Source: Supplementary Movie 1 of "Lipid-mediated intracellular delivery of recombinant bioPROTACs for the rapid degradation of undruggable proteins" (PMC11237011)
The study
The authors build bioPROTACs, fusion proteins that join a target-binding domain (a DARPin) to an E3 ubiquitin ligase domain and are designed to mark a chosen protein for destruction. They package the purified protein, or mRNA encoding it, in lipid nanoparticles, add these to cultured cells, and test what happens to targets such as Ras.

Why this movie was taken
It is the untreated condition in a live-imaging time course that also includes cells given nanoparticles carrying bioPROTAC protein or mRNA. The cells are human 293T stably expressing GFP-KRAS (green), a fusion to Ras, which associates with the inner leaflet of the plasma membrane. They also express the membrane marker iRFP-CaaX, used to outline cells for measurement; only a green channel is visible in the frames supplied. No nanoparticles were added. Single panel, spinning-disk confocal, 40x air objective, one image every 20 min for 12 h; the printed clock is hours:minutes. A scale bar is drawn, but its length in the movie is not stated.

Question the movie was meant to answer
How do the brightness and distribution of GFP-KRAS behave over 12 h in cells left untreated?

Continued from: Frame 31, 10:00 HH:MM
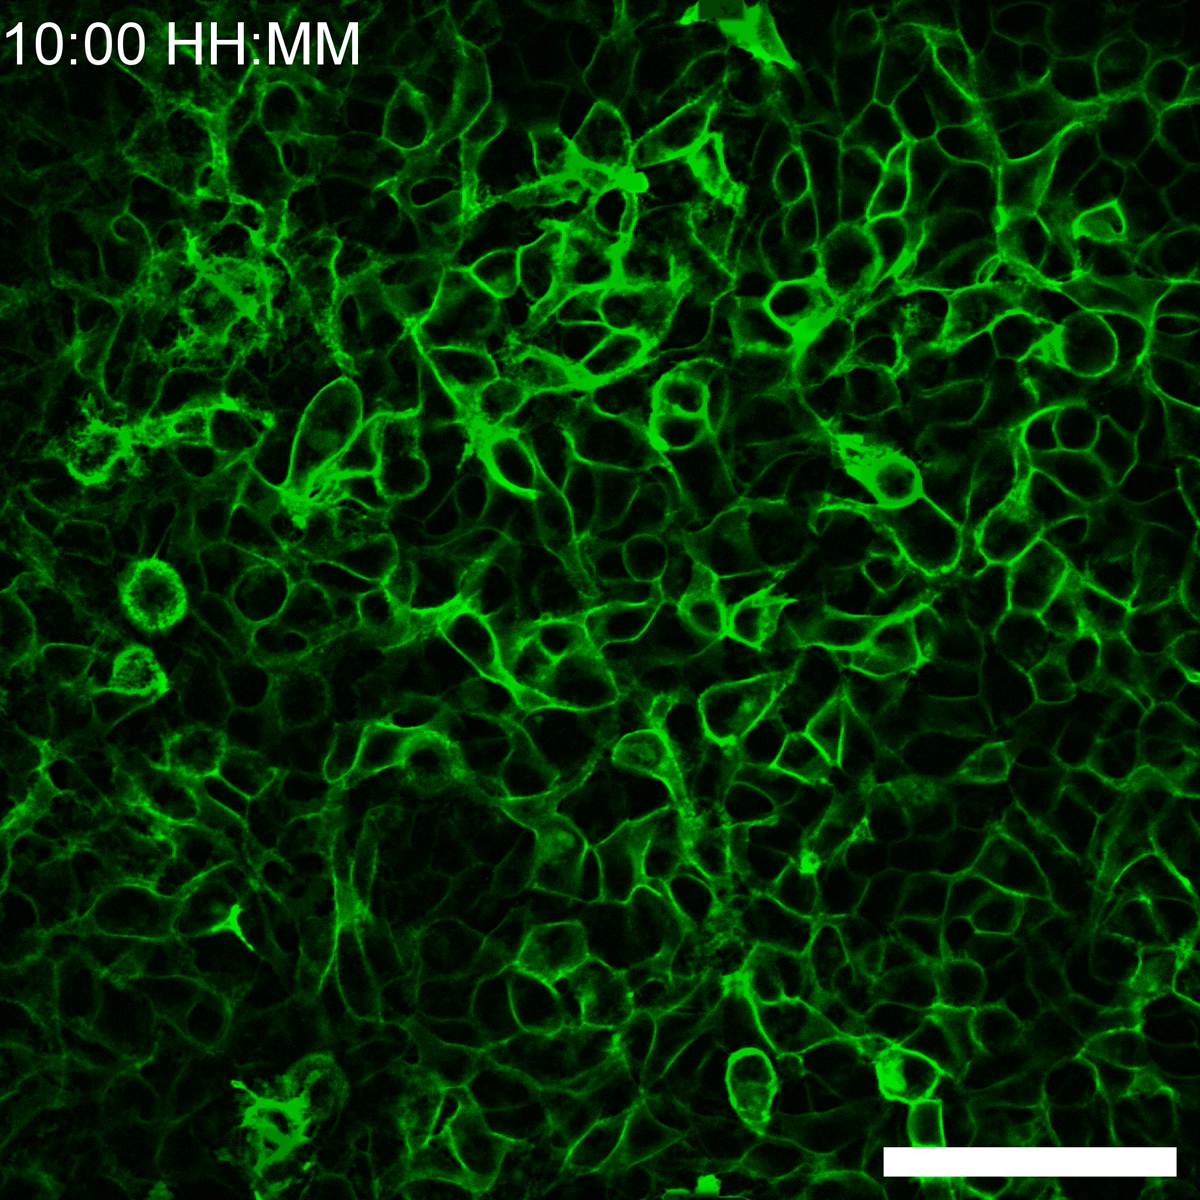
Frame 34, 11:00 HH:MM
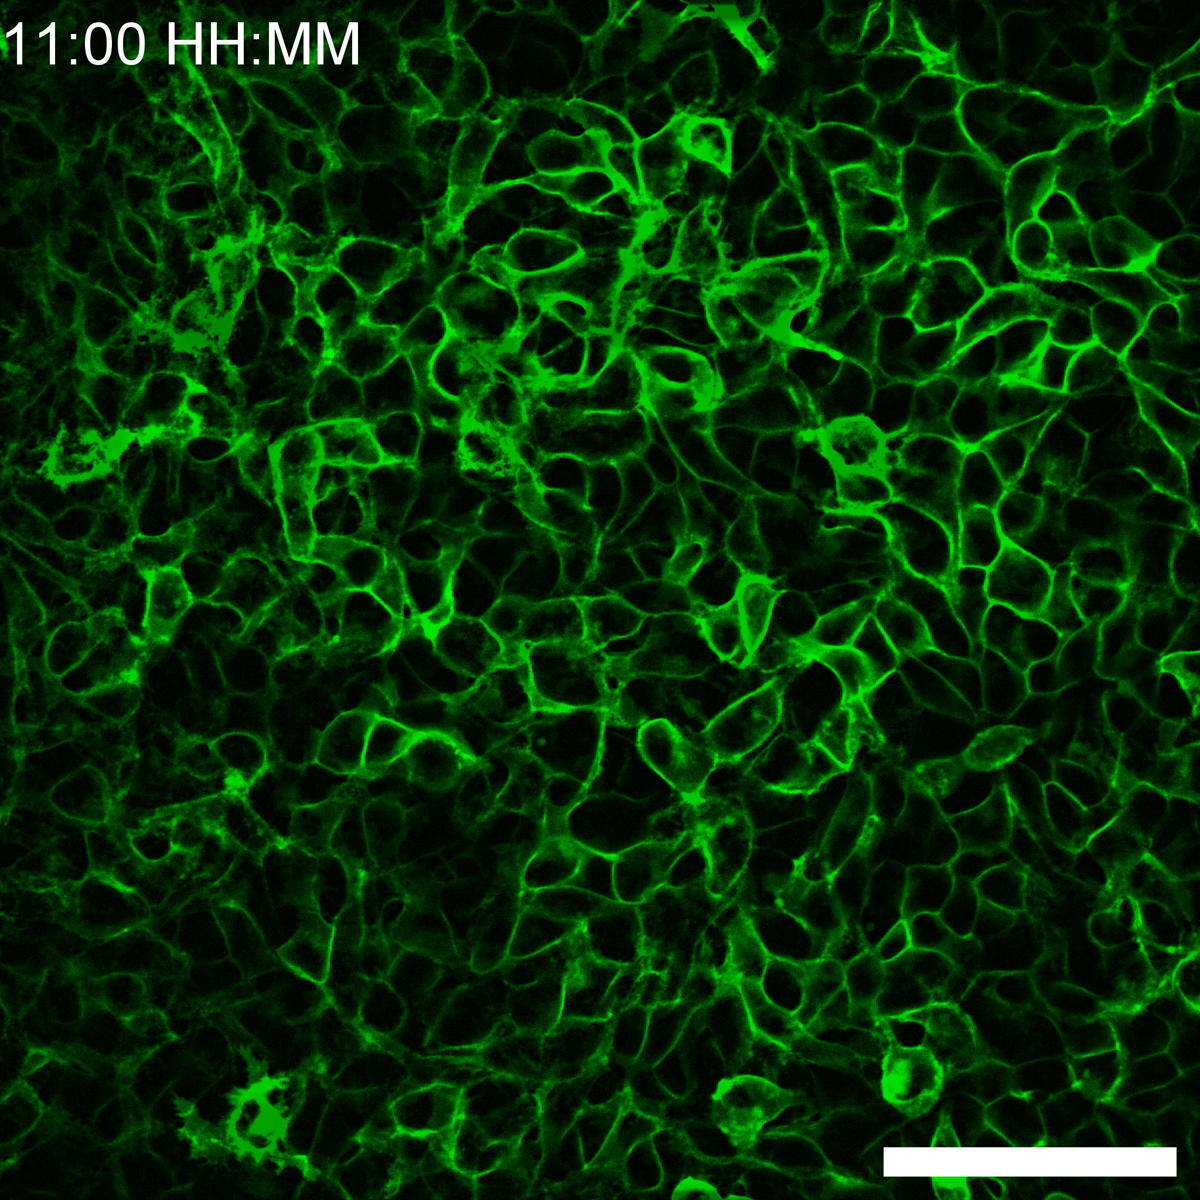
The untreated sheet keeps dividing and exchanging rounded and spread shapes, and GFP-KRAS stays on its membranes. The spiky sphere on the left is replaced by 10:20 by two smaller round outlines that touch, while its former small neighbour is still visible separately as a speckled patch below them. The pair stays joined at a bright contact at 10:40, and an angular cell lies there by 11:00. It has probably divided within 20 minutes, and its daughters are starting to respread, although no furrow was caught.

The stacked rings near the middle become one tapered, thick-walled cell around a single dark space by 10:20, and stay that way. A cell wrapping a neighbour, or one cut at changing heights, fits this. The strongly expressing cell to its right shows two dark spaces by 10:20, then a broad ring with arms, so its "dark centre" need not be one nucleus. In the lower right, an angular cell rounds up but keeps an intense internal patch, perhaps GFP-KRAS on internal membranes, a folded surface or a body inside the cell.

Labelling persists, and mean signal across the sheet is now slightly above its starting level, by about a tenth.

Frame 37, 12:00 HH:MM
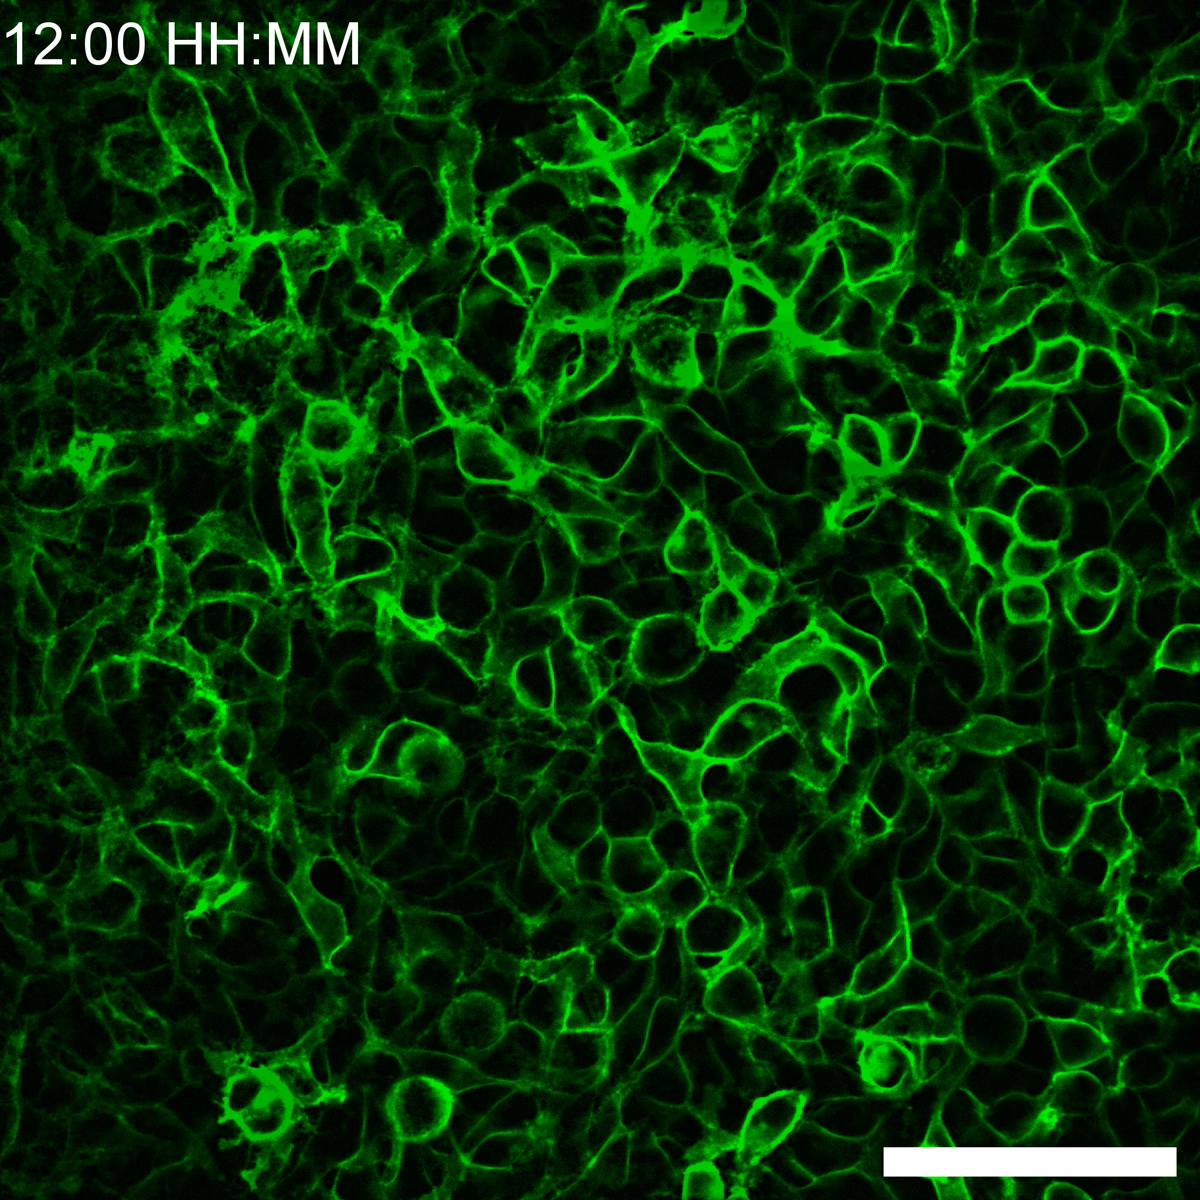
The untreated cells are still dividing at twelve hours, and GFP-KRAS stays on the membrane through the whole sequence. On the right, an angular cell becomes a sphere by 11:20, elongates slightly but stays single through 11:40, and by 12:00 is two small stacked rings, among the clearest divisions in the movie. Beside it, a two-lobed outline at 12:00 is a round cell resting against a second cell; two stacked cells were already there at 11:00, so this is not evidence of another division.

Near the middle, a knobbly patch becomes a rough-edged ring by 11:40 and an angular cell by 12:00. That return to a spread shape fits a folded or grazed surface better than death. In the lower right, the rounded cell keeps its intense patch without dividing, and a smaller ring now lies within its outline, suggesting cell-in-cell contact or overlap.

The sheet ends slightly brighter than it began: mean GFP-KRAS signal is about 17% above the start, borders have gained about 12% and interiors about the same, so the border-to-interior contrast is unchanged. About a tenth more cell outlines fill the field, so denser packing may explain part of the gain. Without a bioPROTAC, synthesis at least offsets turnover and dilution, so sheet-wide loss in treated cells would need another cause.

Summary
GFP-KRAS in these untreated 293T cells reports both how much of the fusion is present and where it sits. From other work, new Ras is lipid-modified and held on the inner plasma membrane, and KRAS has a long half-life (PMC10921066), while turnover and division lower the amount per cell. From 00:00 to 12:00 the cells keep labelled borders and mostly dark interiors, so membrane delivery continues. Mean signal dips by about 6% in the first hour and ends about 17% above the start, so supply at least offsets loss.

The sheet itself stays active. Cells round up and many divide, passing GFP-KRAS to daughters at the membrane: one ring becomes two between 01:00 and 01:20, a far-right cell divides by 07:00, a lower-right cell is two-lobed at 08:20, a left cell becomes two by 10:20, and another on the right becomes two by 12:00. Two rounded cells bleb on the way to becoming two (06:40, 08:00). Other cells round and respread without daughters (lower centre, by 02:00), and some paired outlines are old neighbours, so neither rounding nor a shared partition alone proves mitosis. Several apparent collapses later looked like folded or grazed surfaces, and no death was established. Expression stays uneven from cell to cell throughout.

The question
Untreated cells keep GFP-KRAS mainly at the plasma membrane for 12 h, without sheet-wide loss or a shift into the cytosol. Mean brightness rises slowly after 01:00, mostly in the last three hours and most in the initially dimmer left third. Border and interior signal rise together by about 12%, so the contrast between them is unchanged. About a tenth more cell outlines are present by the end, so crowding may contribute as well as more protein per cell. In the paper's two other movies, presumably the treated conditions, mean signal falls by more than two thirds over the same 12 h; this makes frame-by-frame rescaling an unlikely reason for the steady signal here. Limits remain: the brightest cells may be saturated, the iRFP-CaaX outlines are not visible, no cell was followed for 12 h, and one optical section misses much of each cell. Steady signal also does not reveal turnover rate, endogenous Ras or Ras activity.

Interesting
Two strongly labelled, spiky patches, at the upper and lower left, recur near the same places from 00:00 to 12:00 while neighbours rearrange. They could be long-lived cells or clusters in which high KRAS promotes protrusion, or simply membrane near the focal plane. Persistence is fairly certain, the cause is not. Z-stacks, sparse nuclear labelling and MEK or PI3K inhibitors would test this.

Small GFP-KRAS-lined blebs appear on a two-lobed cell left of centre (06:40) and on a shrinking round cell near the top (08:00), where two cells stand 20 minutes later. In HeLa cells, blebs gather at the poles in anaphase and are thought to relieve pressure as the furrow closes (PMC8065111). The same may happen here, so blebs should not be counted as death. Confidence is moderate, because 20-minute steps miss the furrow. Histone labelling, a caspase reporter and imaging every 1–2 min would settle it.

Some cells appear to curve around or contain others (09:00 near the middle). One lower-right cell holds an intense, membrane-bounded patch from 08:20 to 12:00 that becomes rounder. This could be close wrapping, entosis or overlap; confidence is low. Mixed-colour cells, z-stacks and a ROCK inhibitor, which blocks entosis in other systems, would help.

One upper-right cell makes a sphere about one and a half times the usual width (02:20–03:20), replaced by two cells by 03:40. A large, perhaps polyploid cell dividing in two fits, but no furrow was seen. The size is clear, the ploidy unknown. Histone labelling would show its chromosomes.

